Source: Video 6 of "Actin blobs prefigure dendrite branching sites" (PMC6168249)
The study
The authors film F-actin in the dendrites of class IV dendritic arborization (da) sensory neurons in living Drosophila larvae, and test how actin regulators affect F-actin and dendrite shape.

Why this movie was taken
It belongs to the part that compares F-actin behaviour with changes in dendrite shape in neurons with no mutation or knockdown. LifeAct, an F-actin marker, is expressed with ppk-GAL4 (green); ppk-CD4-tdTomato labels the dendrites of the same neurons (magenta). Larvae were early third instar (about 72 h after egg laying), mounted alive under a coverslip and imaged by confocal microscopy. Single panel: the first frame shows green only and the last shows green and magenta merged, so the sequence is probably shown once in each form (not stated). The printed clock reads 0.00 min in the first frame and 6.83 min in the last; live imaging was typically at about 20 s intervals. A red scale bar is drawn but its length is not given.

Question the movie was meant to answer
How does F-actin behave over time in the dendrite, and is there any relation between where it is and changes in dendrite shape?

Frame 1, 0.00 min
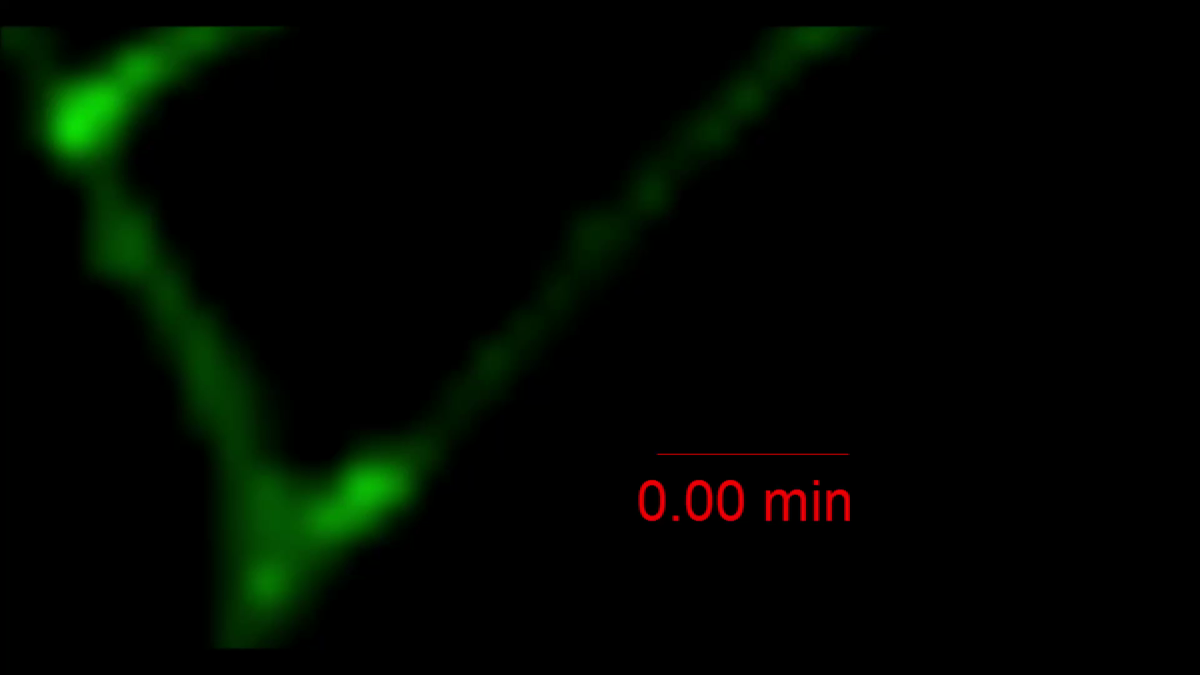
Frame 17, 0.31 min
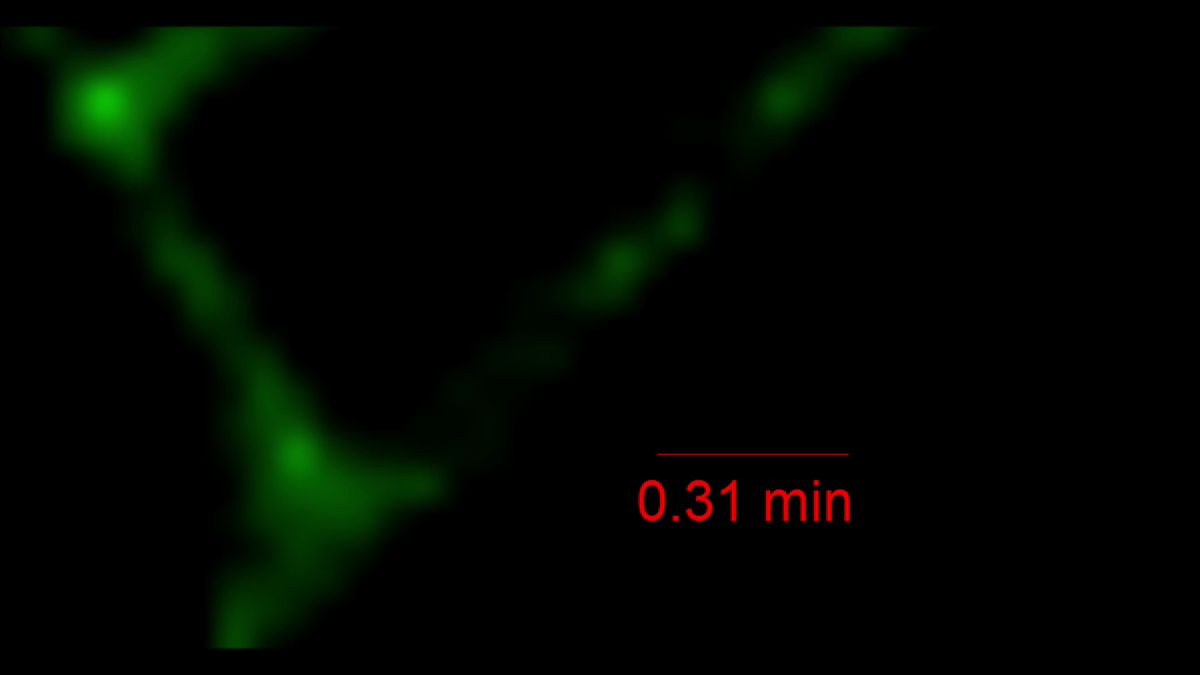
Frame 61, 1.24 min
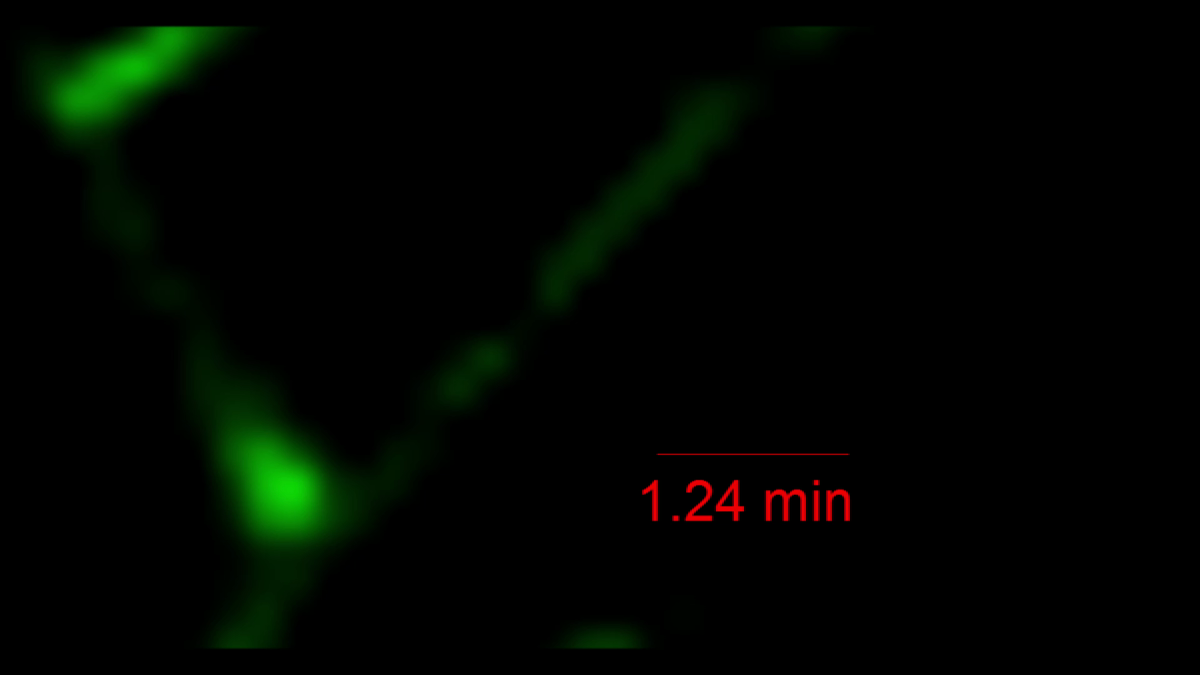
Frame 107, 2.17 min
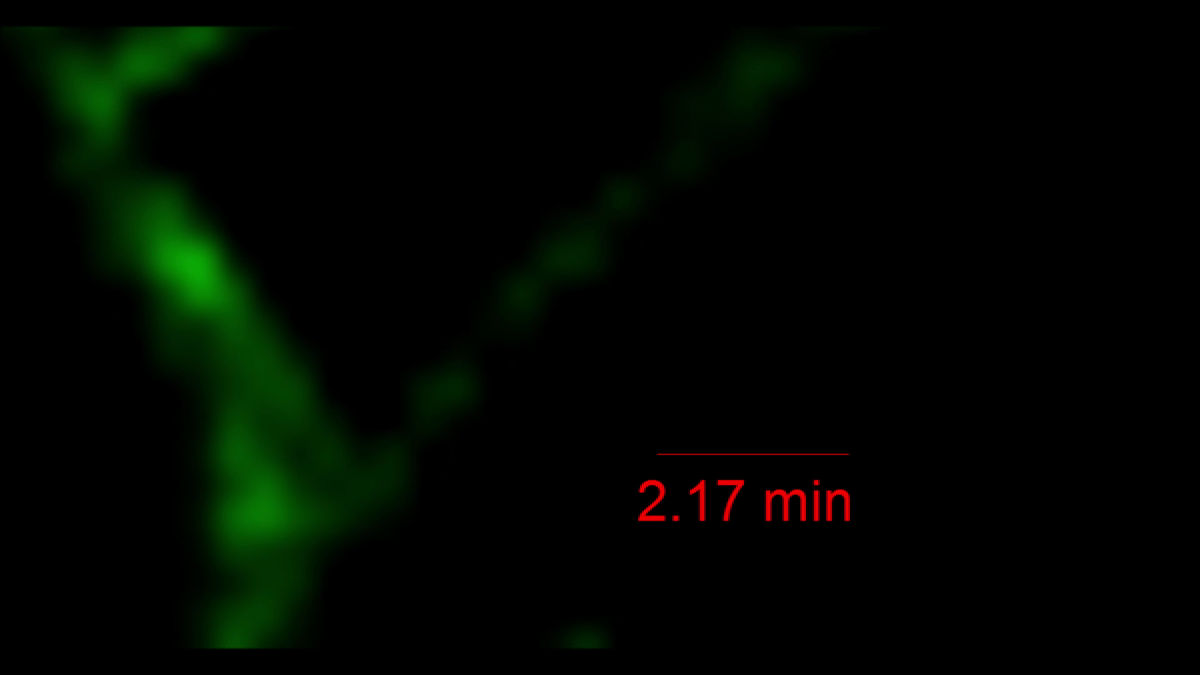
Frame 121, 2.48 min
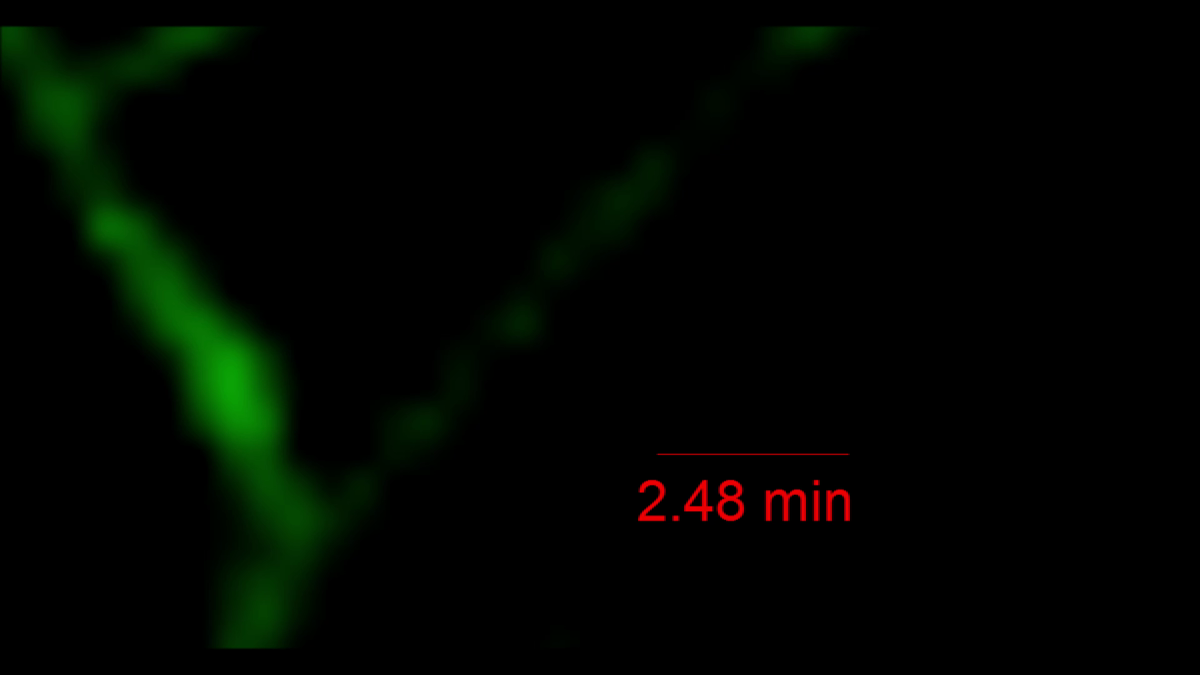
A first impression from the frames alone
One F-actin assembly may travel through the fork, reverse and stall before the branch forms. Seen: the main patch is successively at the thinner branch's base (0.00), the fork (0.62-1.87), well up the shaft (2.17), lower shaft (2.48-4.35), and mid-shaft at the branch site (4.97-5.59). Except around 2.17 min, the sites are mostly adjacent from one step to the next, and there is usually one dominant patch on this path. Inference: this could be a propagating zone of assembly with rear disassembly, able to cross a branch point and reverse, rather than unrelated flashes. Against simple sliding, LifeAct along the shaft rose sharply at 4.97 min, so local assembly must contribute.

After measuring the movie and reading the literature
Travelling actin patch fades before branch-site flare
In one film, a bright patch of actin creeps through a fork in a nerve-cell branch, as the authors already report, but it nearly fades away about a micrometre short of the spot where a sudden actin flare comes just before a new side branch.

What cannot be settled comes first: with one image every 18.6 s and no photoconversion, nobody can tell from this movie whether successive patches share molecules. All of this is one event in one neuron.

The first reader proposed that one zone of actin assembly crosses the fork, reverses, and stalls where a branch will form. The crossing is there. After registration on the membrane label, the main LifeAct patch goes from the thin branch's base through the fork and up the shaft over 2.8 min (net 2.0-2.8 um; two scale sources disagree). Successive patches are closer than in shuffled order (p=0.004, or 0.002 without the worst frame). Video 3 shows the same passage in measurements and Video 7 by eye.

The reversal is not supported. It rests on 1 of 23 frames, at 2.17 min, where the membrane is doubled by movement and two peaks are equally bright.

Continuity to the branch site is not shown. From 2.5 min the patch stays put and dims until, at 4.66 min, nothing stands out. Then, in one interval, LifeAct at a spot 0.9-1.2 um further on jumps about fourfold. That is the largest rise of the movie's 22 intervals, and no stretch of the path loses a matching amount. The protrusion is visible one frame later. A mostly local increase is the likeliest source, but polymerisation itself was not measured. A dim remnant could have crept there: weak peaks at 4.35 and 4.66 min fit that, and influx from the distal side is possible.

Measurements against a special meaning: the same spot was bright at 2.17-2.48 min without branching; the membrane label there also rose, though less; Video 8 builds up steadily instead, and Video 7 is equivocal. So fade-then-flare clearly repeats in 0 of 2 other branching movies measured.

The main finding belongs to the paper. Figure 2A and the Video 6 legend follow this very patch and describe propagation, stalling at 4.97 min and branching at 5.28 min. The text reports turning at forks, splitting and unknown propelling forces. Both figure and legend omit 2.48-4.97 min, when the patch dims. The nearest other paper opened, PMC12516318, reports that LifeAct intensifies just before branching in all controls, with either moving or de novo actin beforehand.

What is left is a caution about one showcase event: its label as a single propagating blob depends on a gap in which the blob almost disappears. Interest is low.

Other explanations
1. The same blob, dimmed, creeps on and re-amplifies at the site (about 40%). For: 134-186-218 px sequence. Against: at 4.66 its peak (35) equals the fork peak (36).
2. Influx from the distal junction (about 15%). For: distal tail and brighter junction at 4.97 (38 to 69). Against: no intermediate position seen.
3. Independent new local burst (about 30%). For: largest rise of 22 intervals, no matching loss. Against: the gap to the old blob is only about 1 um.
The remaining 15% is undetermined. Separate questions: true reversal at 2.17 min, about 10% (one motion-affected frame; splitting fits equally). Drift, focus or bleaching as the whole account, below 5%: tdTomato along the path is 63-67 at 4.0-4.7 min; but path tdTomato fell 80 to 54 over the movie, so late absolute levels are not compared, and 5.90 min is globally dim. Unrelated flashes in 0-3 min, about 5% (p=0.002-0.004).

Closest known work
PMC6168249 (source, opened): same patch, path and branch. Differs: does not show the fade and flare.
PMC12516318 (opened, passages), nearest other: second-instar class IV neurons; about half of 50 control branches from moving blobs and half from puncta arising de novo; LifeAct intensified just before initiation in all controls; Spire needed for the burst. Left over here: one event in which a moving blob nearly vanishes before a flare about 1 um away.
PMC13400641 (opened, passages): actin assemblies in other cells move by polymerisation and disassembly and turn at random; same as the proposed mechanism, not tested in dendrites here.
PMC8534399 (opened, keyword passages): cites the source, nothing closer.
PMC8290545, PMC4805541: search abstracts only. PMC6168268 not available.

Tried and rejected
Reversal (one motion-affected frame). A fast jump: the 3.07 um step of the dominant peak at 4.66-4.97 starts from the fork peak, so it is not used. Fade-and-flare as a general rule: Video 8 against, Video 7 equivocal. The Fig 2A scale as sole scale: the legend's 2 um bar disagrees, so ranges are given. My first report called thin-branch LifeAct steady; it fell from 15.4 to 12.3 (3.73-4.66 min), so it is no longer used as evidence.

